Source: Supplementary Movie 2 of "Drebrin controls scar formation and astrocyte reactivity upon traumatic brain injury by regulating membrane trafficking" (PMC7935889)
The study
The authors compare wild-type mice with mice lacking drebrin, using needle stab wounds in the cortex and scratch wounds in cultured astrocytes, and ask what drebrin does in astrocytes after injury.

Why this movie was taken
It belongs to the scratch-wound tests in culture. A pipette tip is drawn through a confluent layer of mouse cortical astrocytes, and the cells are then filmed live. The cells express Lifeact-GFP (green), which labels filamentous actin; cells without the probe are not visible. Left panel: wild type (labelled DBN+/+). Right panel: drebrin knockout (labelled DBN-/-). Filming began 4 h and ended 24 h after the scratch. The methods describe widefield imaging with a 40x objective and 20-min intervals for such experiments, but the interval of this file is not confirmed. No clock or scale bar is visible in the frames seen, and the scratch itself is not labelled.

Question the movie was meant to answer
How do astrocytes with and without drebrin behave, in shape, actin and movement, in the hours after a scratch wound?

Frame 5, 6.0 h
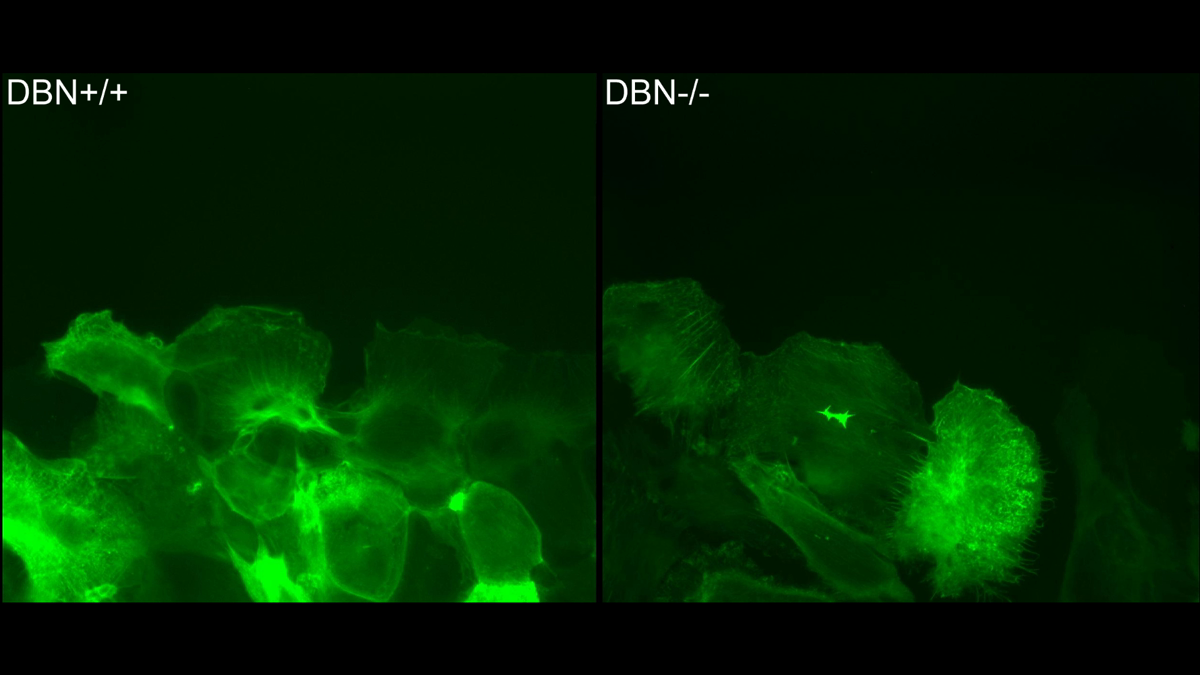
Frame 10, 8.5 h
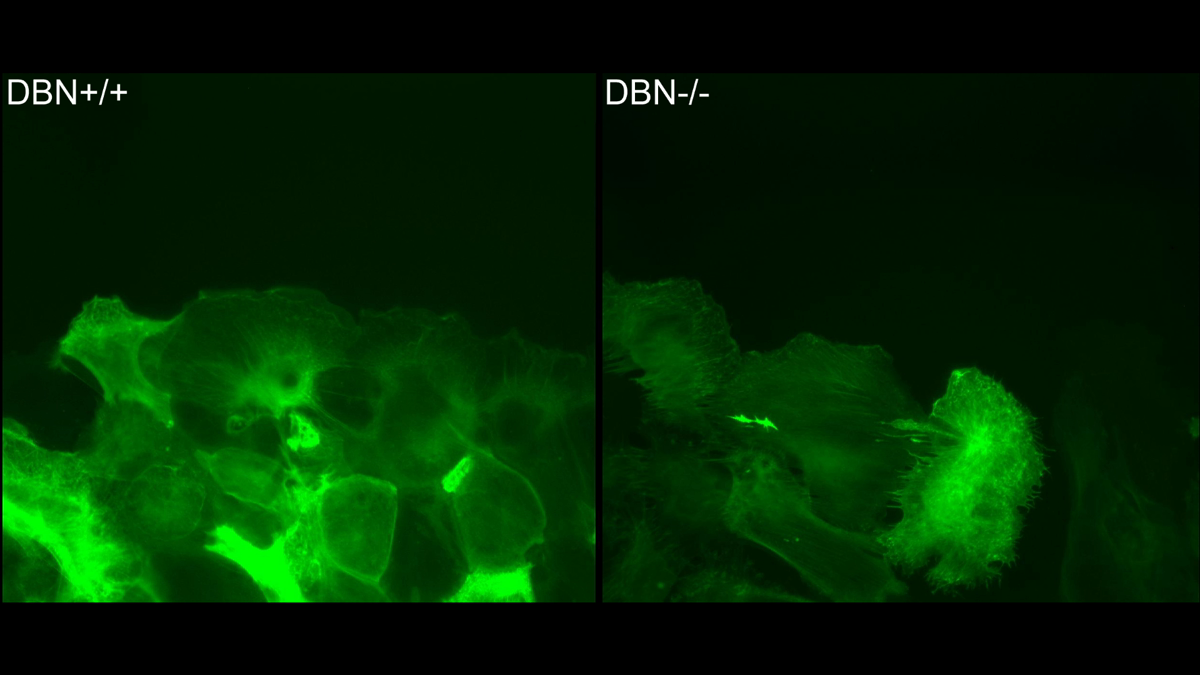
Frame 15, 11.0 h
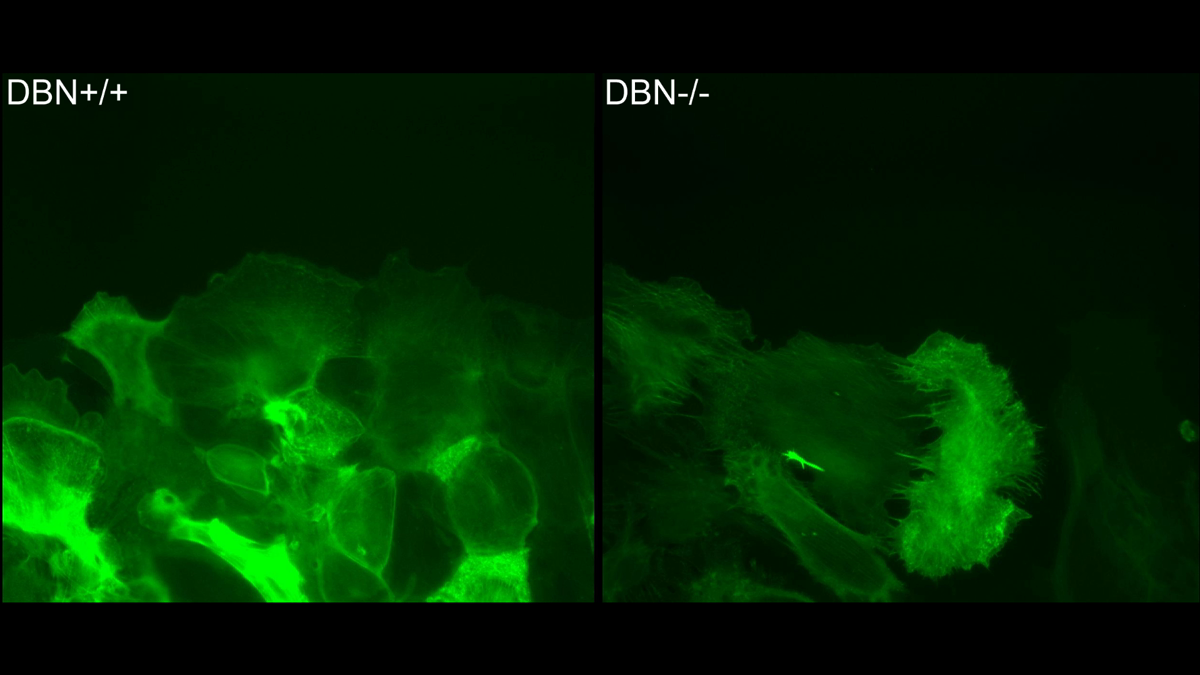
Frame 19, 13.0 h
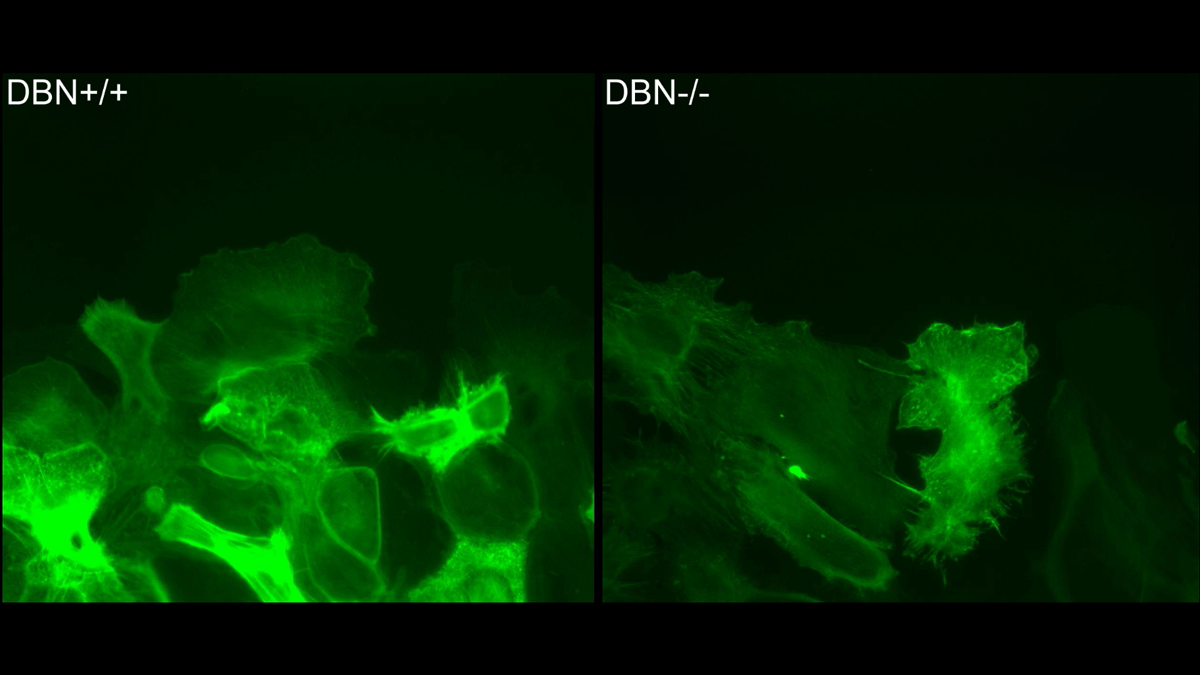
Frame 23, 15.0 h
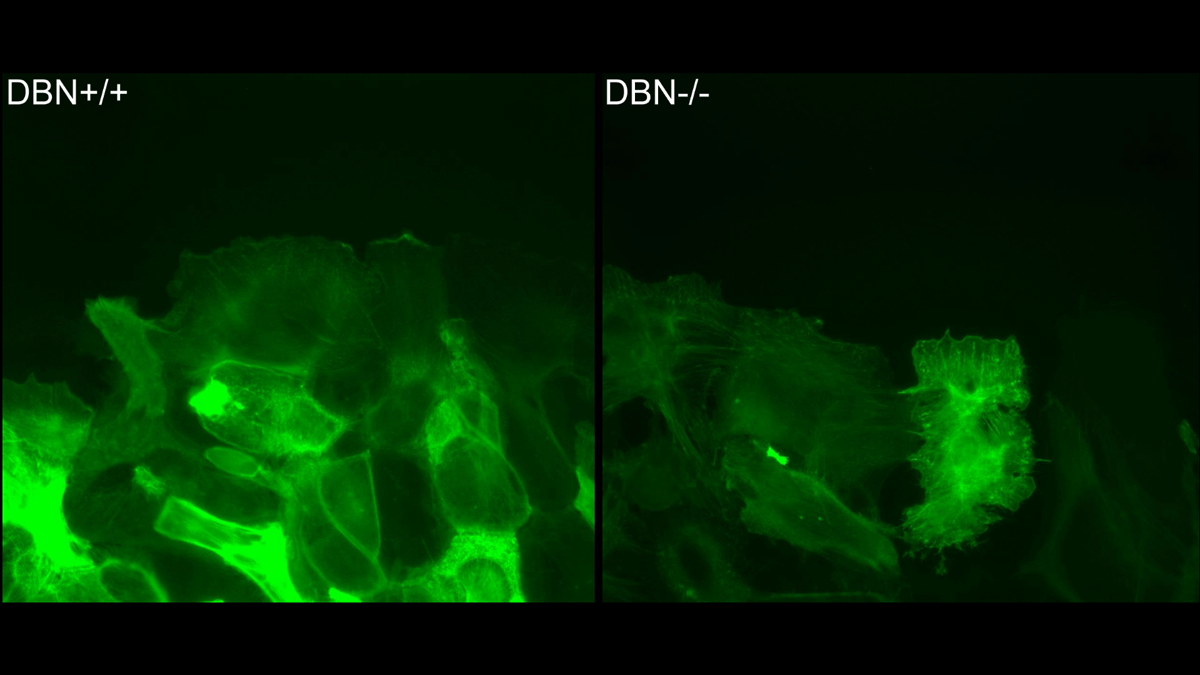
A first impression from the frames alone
A small F-actin body appears to spread into a ringed disc, recondense, travel toward the wound and end as a tether on a border cell. Seen: a compact spot at 4.5-6.5 h is followed in place by a punctate patch at 7 h and a dim disc with a circular rim at 8-9 h, which becomes smaller and brighter by 9.5-10 h. At 10.5-11 h a compact body with a dark centre touches the tip of the bar-shaped cell, and by 13 h it is separate. It then shifts stepwise toward the leftmost border cell and from 18.5 h appears as a strand hanging from that cell's rear until about 22 h. Inference: this could be a living anucleate fragment or very small cell that spreads, contracts, crawls and is captured by, or fuses with, a leader. A dorsal ruffle followed by an unrelated fragment pinched from the bar-shaped cell would give a similar sequence. The notes do not describe it.

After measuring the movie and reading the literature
An actin-rich blob spreads, shrinks, then moves forward
In one event in a wounded layer of normal mouse astrocytes, a tiny actin-bright spot was followed by a rimmed disc about 26 micrometres wide, then a compact lump that moved forward along with the retracting edge of the cell layer and was last seen as a thin strand; what it is made of and what moves it were not tested.

What cannot be settled comes first. This is one full event in one wild-type field, in one widefield channel at 30-min spacing. Membrane, nucleus, parent cell, depth and force are untested, and no random-site null was run for the rim or for the towing correlation.

The stages the first reader described are in the pixels. A 3-6 um bright spot lies on a dim cell at 4-6 h. A scalloped rim surrounds a patch at 6.5 h and a disc about 26 um across by 7.5-8.5 h (scale inferred). The outline is found in 7 of 7 frames from 6.5 to 9.5 h, over 50-81% of the circumference, against 28-36% in three earlier frames. The bright mass then shrinks, touching the bar-shaped cell in 8 of 8 frames from 9.5 to 13 h. A compact body, about 10 x 7 um, is separate by 14 h, touches the bar again at 15.5 h, moves toward the wound and is a strand under the border cell until about 22 h. Identity is weak at the first spots, across 7-8 h, and from body to strand, where masks fail or barely overlap. Drift is excluded.

The interpretation holds only in part. Net signal rises about tenfold from 5.5 to 7 h, hard to square with a closed parcel; but the fixed window gains only 12% from 6 to 7 h and was already rising earlier, so refocused light or a settling cell remains possible. Independent crawling is not supported: the body moves with the gap edge (r=0.994; step r=0.77; n=10 frames). Both are steady trends, and the body lags, 44 against 61 px. Substance may also have come from the bar cell.

Published dorsal ruffles last up to tens of minutes (PMC4289068), shorter than this outline, though repeated rings cannot be excluded. A second bulb-to-disc event occurs beside a collapsing cell in the same field; its signal rose and stayed high, so it repeats the early stages only. I favour a cell protrusion that spreads, contracts and leaves a carried remnant (about 50%), over an independent small cell or fragment (20%).

The paper does not report it: Fig. S5A shows this field at 4 h and 24 h only, and the text uses Movie 2 for outgrowth. The two other movies opened cannot test it. Membrane and nuclear labels with z-stacks at minute intervals would decide.

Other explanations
A) Independent small cell or anucleate fragment throughout, about 20%. FOR: no stalk; body optically separate from f20-f21. AGAINST: tenfold signal change; dark centre in 1 frame only; late motion follows the gap edge. Not excluded: needs membrane and nuclear labels.
B) Dorsal ruffle(s), then a piece pinched from the bar cell, about 12%. FOR: starts as a point, ring, collapse; mask touches the bar f12-f19. AGAINST: published rings move about 0.1 um/s with lifetimes up to tens of minutes (PMC4289068); here an outline is present in 7 consecutive 30-min frames. Rings recurring at about 6-min intervals are published too, so repeats between frames cannot be excluded.
C) Cell settling from above focus, about 12%. FOR: window rise only 12%; 1 rounded cell seen passing in the knockout field. AGAINST: growth starts at a sharp in-focus spot with an asymmetric rim.
D) Artefact, about 2%. Remainder: unrelated structures succeeding one another, given the weak links in a check. Microglia disfavoured, not excluded: LME treatment and gfaABC1 promoter.

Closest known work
Nearest opened: PMC4289068, circular dorsal ruffles in fibroblasts, some with LifeAct: point, expanding ring, closure. Differs: seconds-to-tens-of-minutes rings and no lasting lump reported in the passages read. PMC11473597 (opened): migrasomes, 0.5-3 um bodies on retraction fibres; ours is about 10 x 7 um and precedes the strand. PMC5396045 (opened): astrocyte actin after scratch, no disc or moved body in the passages read. Openings only: PMC3419615 (microglia in astrocyte cultures), PMC7842913 (dragged cell fragments after BepC). Left as new: only this one hours-long disc-to-lump-to-strand sequence in a wild-type astrocyte scratch; no match in the titles/openings of checks.

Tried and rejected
Missing tests: random-site null for the rim and for the window signal (set up in a check, only the disc site printed, not used); a null for the towing correlation; mask tracking of the second event; systematic count in the knockout field. Not run; the call budget was nearly spent.
Closed-parcel spreading of the early spot: disfavoured, not excluded. Autonomous crawling: not supported, not excluded. Dorsal ruffle alone: disfavoured. Drift or duplicate frames: rejected.
Brightness caution: when a right wild-type cell collapsed, signal above 60 rose 1.6-fold while window mean stayed 73.0 to 73.1 (f17-f18), so above-threshold gain alone is not new material. Gap-edge detection failed in several columns at f30-f32.

